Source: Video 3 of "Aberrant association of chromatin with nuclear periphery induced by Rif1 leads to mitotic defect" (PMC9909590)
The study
The authors study Rif1, a chromatin-binding protein that regulates replication timing and telomeres in Schizosaccharomyces pombe. They examine cell growth, the cell cycle and chromatin position at normal and raised Rif1 levels.

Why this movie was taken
To follow Rif1 at its normal level in living cells. Rif1-mKO2 (red) and Taz1-EGFP (green; Taz1 is a telomere-binding protein) are both expressed from their endogenous loci; Rif1 is not overexpressed. The strain listed also carries the nda3-KM311 mutation. This is the merged view, one panel of many cells in a drawn box with a grid; cell outlines are not labelled. Spinning-disk microscopy, 41 planes 0.2 µm apart, deconvolved and shown as a maximum intensity projection. Images were taken every 2 min for 2 h; the file has 59 frames. The printed clock appears to run from 0 to 58 s, one second per frame, so it probably counts frames rather than real time. Scale bar appears to read 7 µm.

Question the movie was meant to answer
Where is the Rif1 signal relative to Taz1, and how do the two signals behave over time?

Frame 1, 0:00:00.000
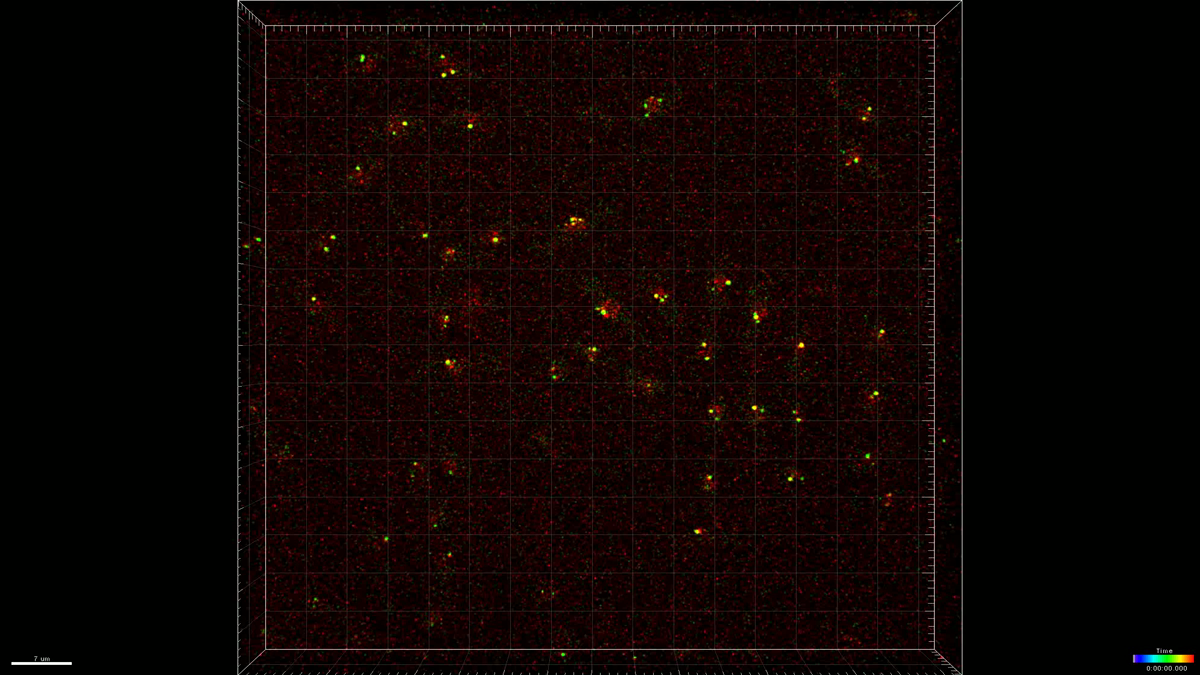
Each fission yeast nucleus carries three chromosomes, whose six ends (twelve chromatids' ends after replication) are bound by Taz1. In other work, Taz1 recruits Rif1 to telomeres, and interphase telomeres gather into a few clusters tethered at the nuclear envelope. Rif1 also binds sites along chromosome arms, where it brings in PP1 phosphatase to oppose the kinase that fires origins, keeping late origins quiet. With both proteins at endogenous levels, the movie asks how much Rif1 stays with telomeres and how much lies elsewhere on chromatin as cells proceed.

At the start, most visible nuclei hold one to four compact Taz1 foci, and Rif1 coincides with many of them, so telomere clusters are its most concentrated sites. Rif1 also forms a weaker, granular haze about 2–3 µm across, roughly the size of a nucleus, probably its nucleoplasmic and chromosome-arm pool. Taz1 foci often sit at the edge of this haze, as expected for telomeres at the nuclear periphery. The overlap varies: some foci are dominated by Taz1, and one nucleus has several such foci around a Rif1-rich interior. These differences may reflect cell-cycle stage or weak signal. The nda3-KM311 tubulin mutation blocks mitosis only in the cold, and the temperature is not given, so no arrest can be assumed.

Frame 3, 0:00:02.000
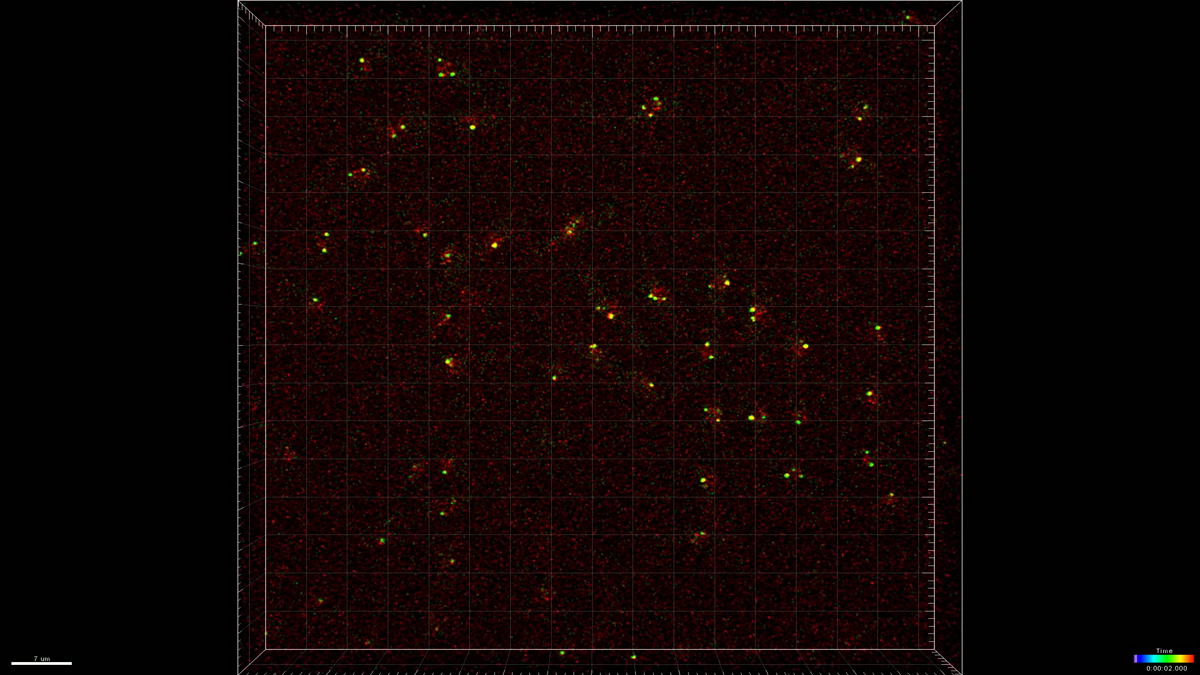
Telomere clusters hold together in most nuclei over these two intervals (about 4 min at the stated sampling), while shifting by up to about a micrometre. Taz1 foci keep roughly their number and stay beside or at the rim of the Rif1 haze, as expected for envelope-tethered telomeres that can still slide and turn with the nucleus. Small changes in focus number may only reflect neighbouring foci merging or separating in projection.

One nucleus near the centre behaves differently. Its few bright shared foci become a group of smaller ones amid strong Rif1 signal, then a narrow, slanted row with weaker Rif1. This may be mitosis: in other work, telomeres detach from the envelope and decluster, and anaphase stretches the chromosomes along the spindle. Two separated daughter masses are not yet visible, so nuclear rotation remains possible.

Several foci elsewhere now look more Taz1-dominated, which could mean Rif1 exchange or simply mKO2 bleaching.

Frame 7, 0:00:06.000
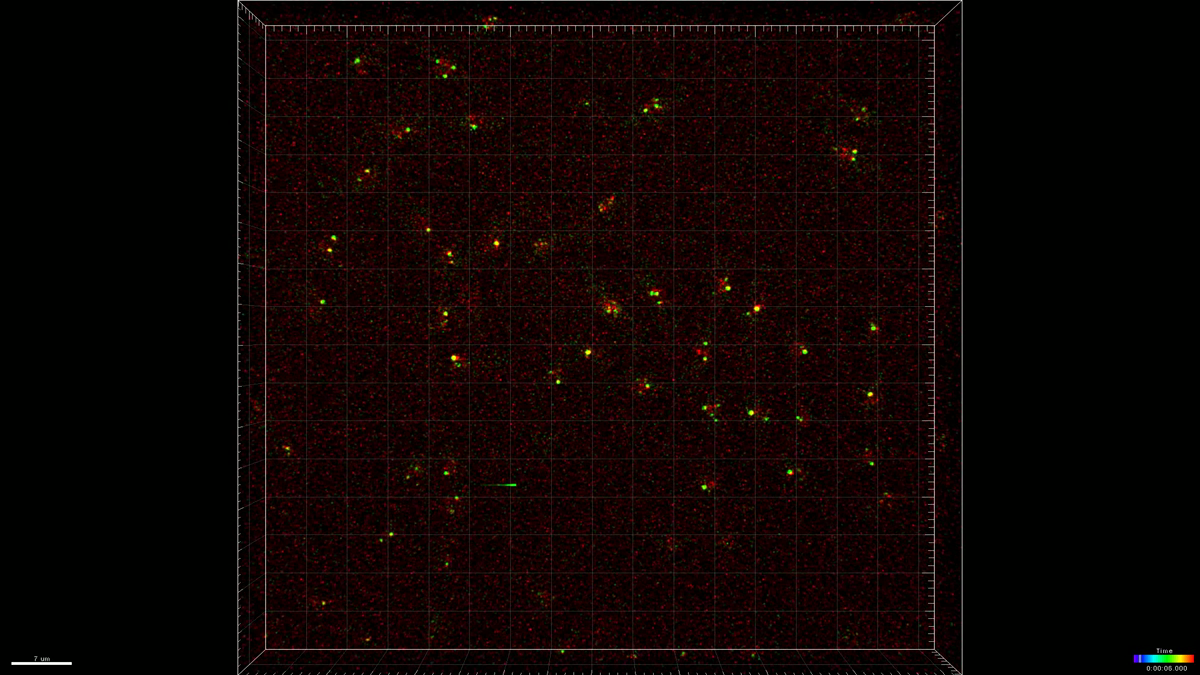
The nucleus suspected of entering mitosis has completed chromosome segregation, which rules out simple rotation. Its row of Rif1 and Taz1 first stretches to about 4 µm, then splits into two masses roughly 6 µm apart, reaching nearly 9 µm by the last two frames, where separation slows. At the stated 2 min sampling this is about 1 µm/min, plausible for anaphase B, when the spindle elongates and pushes the daughter nuclei apart. A working spindle means the nda3-KM311 tubulin is functional in this cell, so it is not arrested.

Both daughters inherit Rif1 as well as Taz1, but as small, dim grains rather than bright clusters, suggesting that their telomeres have not yet regrouped.

A neighbouring nucleus now exchanges its few bright foci for a tight group of smaller Taz1 foci amid strong Rif1. The first nucleus looked like this before stretching, so this is probably early mitosis. Most other nuclei keep their interphase-like clusters.

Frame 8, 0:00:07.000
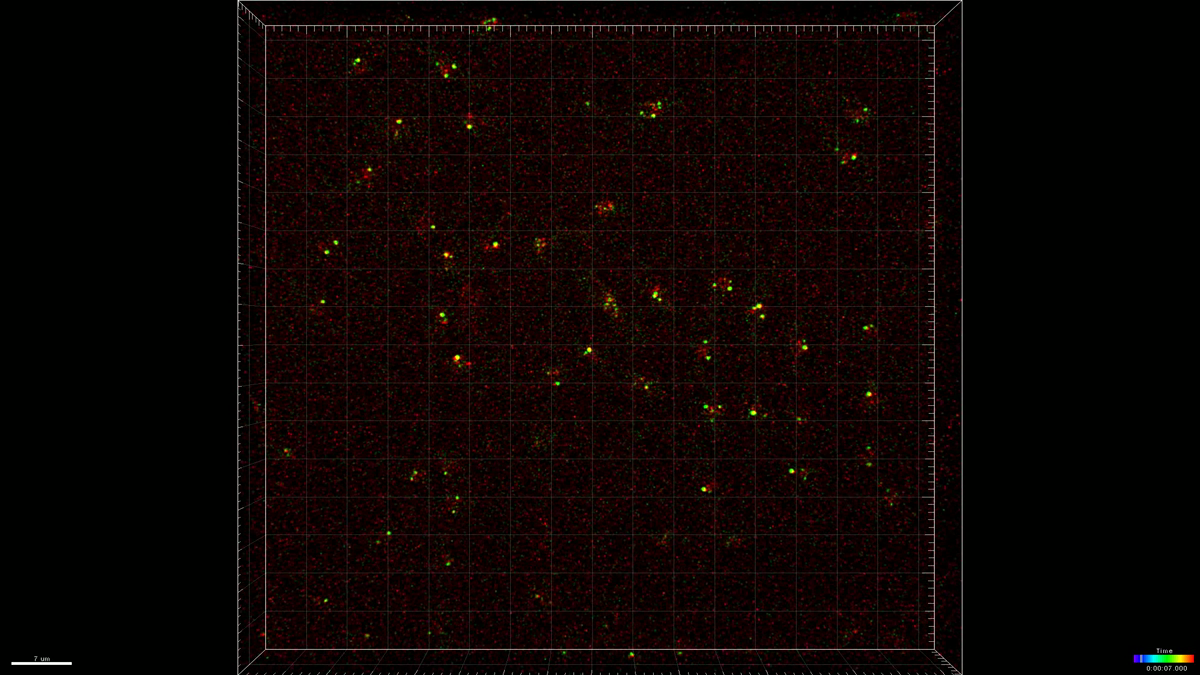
The second mitotic nucleus now seems to be starting anaphase. Its tight group of small Taz1 foci has drawn out into a slanted row about 3 µm long, with Rif1 weaker and scattered among the foci. The first nucleus passed through this same shape just before it split, which strengthens the early-mitosis reading, although two daughter masses are not yet visible. Telomeres probably trail along the chromosome arms as the spindle pulls the centromeres poleward, so individual ends are laid out along its axis.

The first nucleus's daughters stay about 8.5–9 µm apart, so spindle elongation has probably ended. Their Taz1 foci are still several and dim, showing that telomeres have not regrouped. One daughter keeps a fairly strong Rif1 patch, so Rif1 is not simply lost from segregated chromatin.

Elsewhere, interphase-like nuclei keep their bright clusters. A few show an extra focus, which could be clusters separating or just projection.

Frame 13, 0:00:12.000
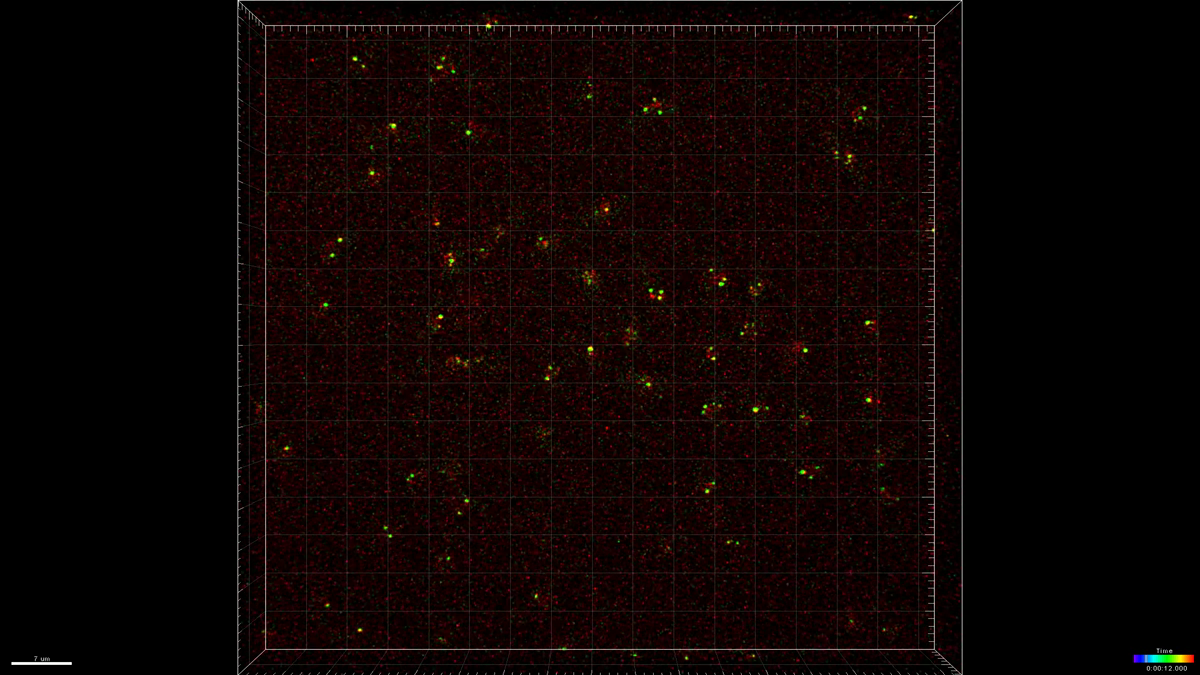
The second mitotic nucleus completes segregation, confirming the earlier suspicion of anaphase. Its row of Taz1 foci splits into two masses about 4 µm apart, which reach roughly 7 µm one interval later and then hold near 8–9 µm, the same fast-then-plateau course as the first.

At least two more nuclei follow. One just beside it disperses its bright clusters into many small Taz1 foci around Rif1, stretches, then splits to about 5 µm. Another loosens its clusters and ends as a row about 4 µm long, so telomere declustering repeatedly precedes elongation. These staggered divisions argue against a common nda3 arrest. A nucleus near the edge also now shows several small foci instead of one dominant focus, possibly early mitosis.

Granular Rif1 and Taz1 persist on both daughter masses. In the first division, one daughter has regained a brighter shared focus, perhaps because telomeres are regrouping and Rif1 is concentrating there again; its sister remains less compact.

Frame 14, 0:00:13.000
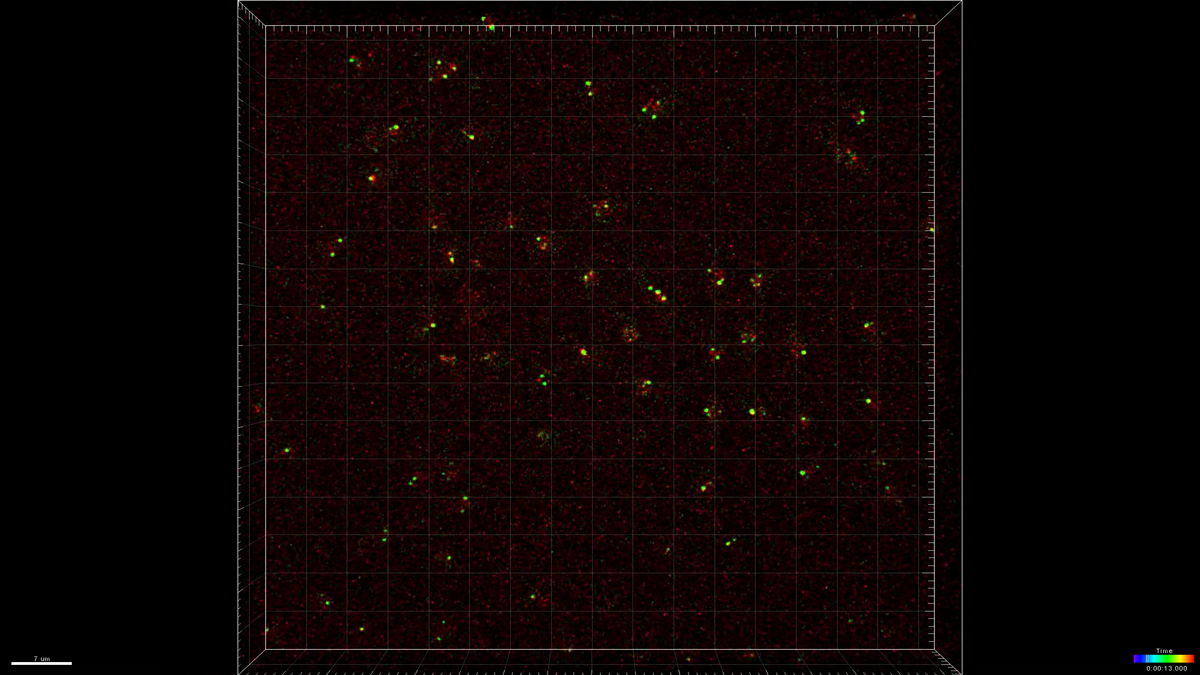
The nucleus that ended the last interval as a row has now segregated its chromosomes: the row of Rif1 and Taz1 separates into two masses about 5 µm apart. If the 2 min sampling holds, it follows the same course as the earlier divisions, with the elongating spindle probably driving the daughters apart. Both keep granular signal, one looking richer in Rif1, but neither has a bright telomere cluster. Rif1 therefore stays with segregating chromatin, though the imbalance between sisters may be noise or depth. The other pair that had just split, to the right, widens from about 5 to 7 µm, again near 1 µm/min.

The nucleus near the edge suspected of early mitosis loses its distinct foci to a dimmer, Rif1-rich granular patch. This fits further telomere declustering, but it has not elongated.

Near the centre, one granular nucleus regains a brighter shared focus, possibly by telomere regrouping. A neighbour's three bright foci shift from a triangle into a line about 2 µm long. They stay compact, so this could be nuclear rotation or telomere sliding, but foci lining up also preceded the earlier anaphases, so early mitosis remains possible.

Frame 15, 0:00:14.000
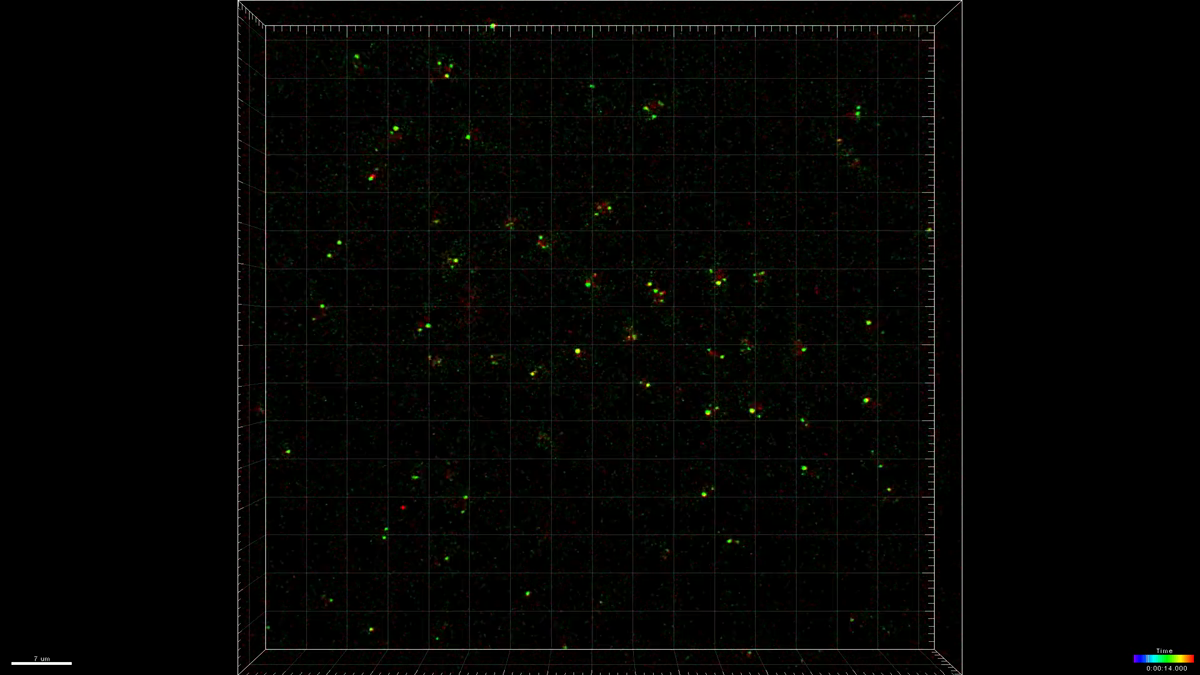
The most recent division continues through anaphase: its sister chromatin masses move from about 5 to 7 µm apart in one interval, near 1 µm/min at the stated sampling. That matches the earlier divisions before their plateau, so the spindle is probably still elongating. Both sisters keep small Rif1 and Taz1 grains without a bright cluster, and Rif1 now looks more even between them, so the earlier imbalance was probably noise or depth.

The nucleus near the edge suspected of early mitosis now has two weak groups about 3 µm apart, which may be the start of anaphase.

The nucleus with three aligned foci now shows a smaller fourth beside them. It has not stretched beyond about 2 µm, so the extra focus could be a telomere cluster starting to break up before anaphase, or foci resolved by rotation. Most other interphase-like nuclei keep bright Taz1 clusters with Rif1 on or beside them.

Rif1-channel background drops across the whole field, including between nuclei, so this is a processing or display change, and dimmer haze here cannot be read as Rif1 leaving chromatin.

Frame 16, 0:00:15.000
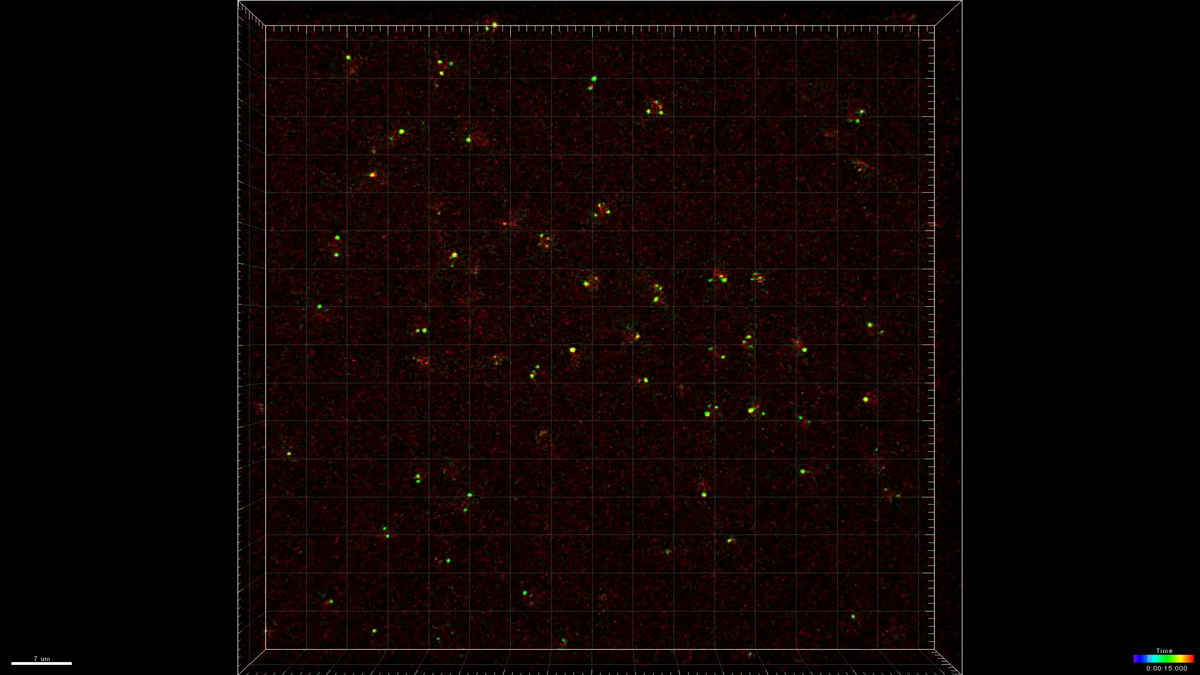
The nucleus near the edge is now in anaphase, confirming the earlier suspicion. Its two weak groups of Rif1 and Taz1 move from about 3 to 5 µm apart, near 1 µm/min if the 2 min sampling holds, so spindle elongation is probably driving them apart. One sister holds its grains in a short row and the other is very faint, and neither has a bright telomere cluster.

The previous division's sisters move from about 7 to nearly 9 µm apart, the distance where earlier pairs stopped, so its spindle is probably near full length. Both stay granular, so telomere regrouping again lags behind segregation.

Right of centre, a dim, granular nucleus gains brighter shared foci, perhaps by regrouping. Another nucleus keeps two Taz1 foci about 2 µm apart on opposite sides of its Rif1 haze while their axis turns, consistent with nuclear rotation.

Rif1-channel background returns across the whole field, including between nuclei, so brighter haze does not show Rif1 gain.

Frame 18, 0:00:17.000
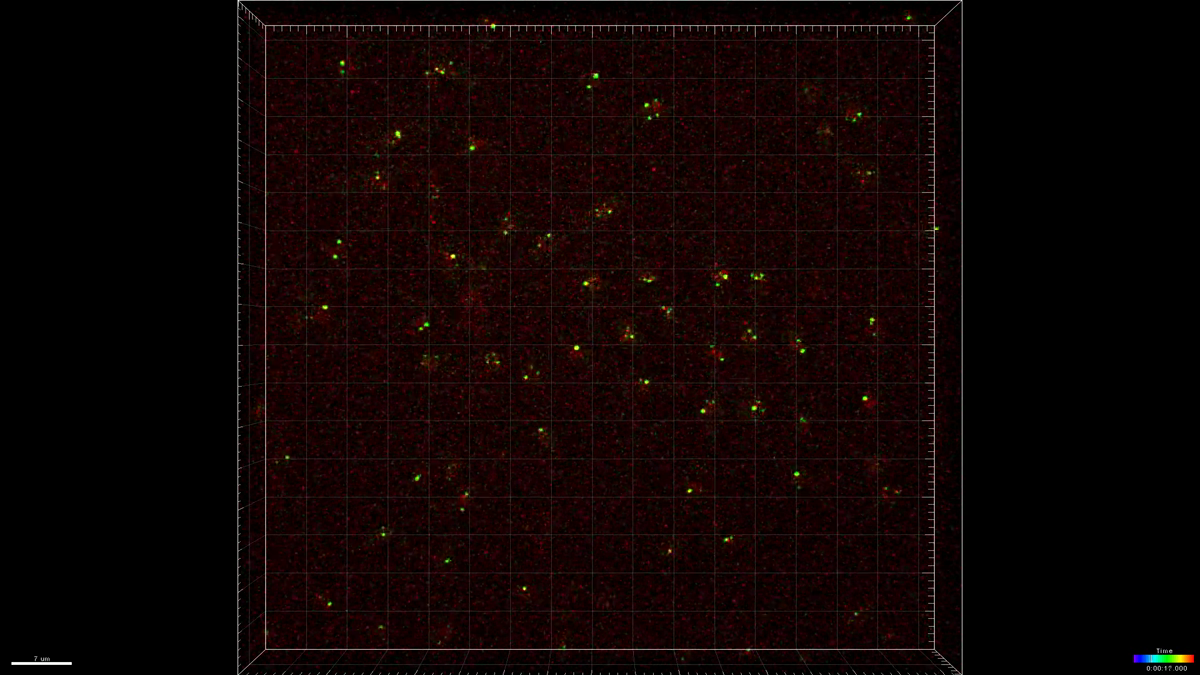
The nucleus whose three bright foci had lined up now enters anaphase, so that alignment was a prelude to mitosis. Its Taz1 foci, four or five by the first interval, form a line about 2.5 µm long, then in the next interval part into two masses about 4 µm apart. It held an aligned array for about four frames before separating, as expected if its telomeres were already arranged along a short metaphase spindle. These sisters keep small but fairly bright Taz1 foci with Rif1 on or near them, so both proteins travel with segregating chromatin, probably in part on telomeres that have not fully dispersed.

The edge division's sisters reach about 7 µm apart in the first interval, then barely separate further, so its spindle is probably slowing. The pair that had reached nearly 9 µm draws back to about 7.5–8 µm. That fits nuclei relaxing toward their half-cell centres after spindle disassembly, though tilt or chromatin rearrangement could contribute. One of these sisters now shows a ring of small Taz1 foci around Rif1, possibly early return of telomeres to the envelope.

Below the centre, a dim granular nucleus gains a bright shared focus, probably by telomere regrouping. Near the top, a nucleus's foci align into a row about 3 µm long, which could be early mitosis or rotation.

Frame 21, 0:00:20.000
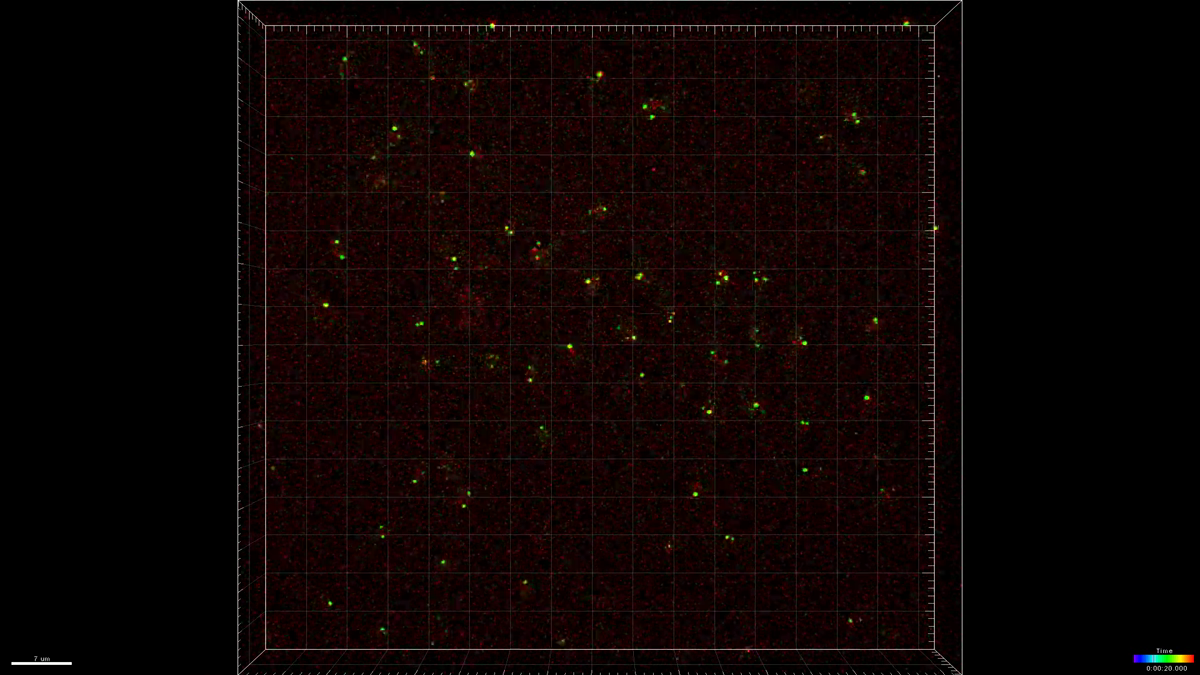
The nucleus near the top that had lined up its foci completes chromosome segregation, so that row was mitosis rather than rotation. Its Rif1 and Taz1 stretch from about 3 to 4 µm, then part into masses about 6 and finally 7 µm apart. This is again about 1 µm/min at the stated sampling, consistent with spindle elongation. Both sisters carry small Taz1 grains with little Rif1 visible. A single Rif1-rich spot lies about midway between them, roughly 1.5 µm off their axis. It could be lagging chromatin, or a focus of another nucleus crossing in projection.

Right of centre, two masses, probably the last note's anaphase sisters, widen from about 4 to 6.5 µm and then hold near 6. They keep fairly bright Taz1 foci, so telomeres may disperse less fully in some divisions.

Left of centre, a dim granular nucleus gains a compact Rif1-rich shared focus beside a Taz1-dominated one, and another gains two bright shared foci. This is probably telomere regrouping, with Rif1 concentrating where Taz1 gathers. The Rif1-channel background falls only slightly here, so it cannot create these gains, although depth and cluster orientation still could.

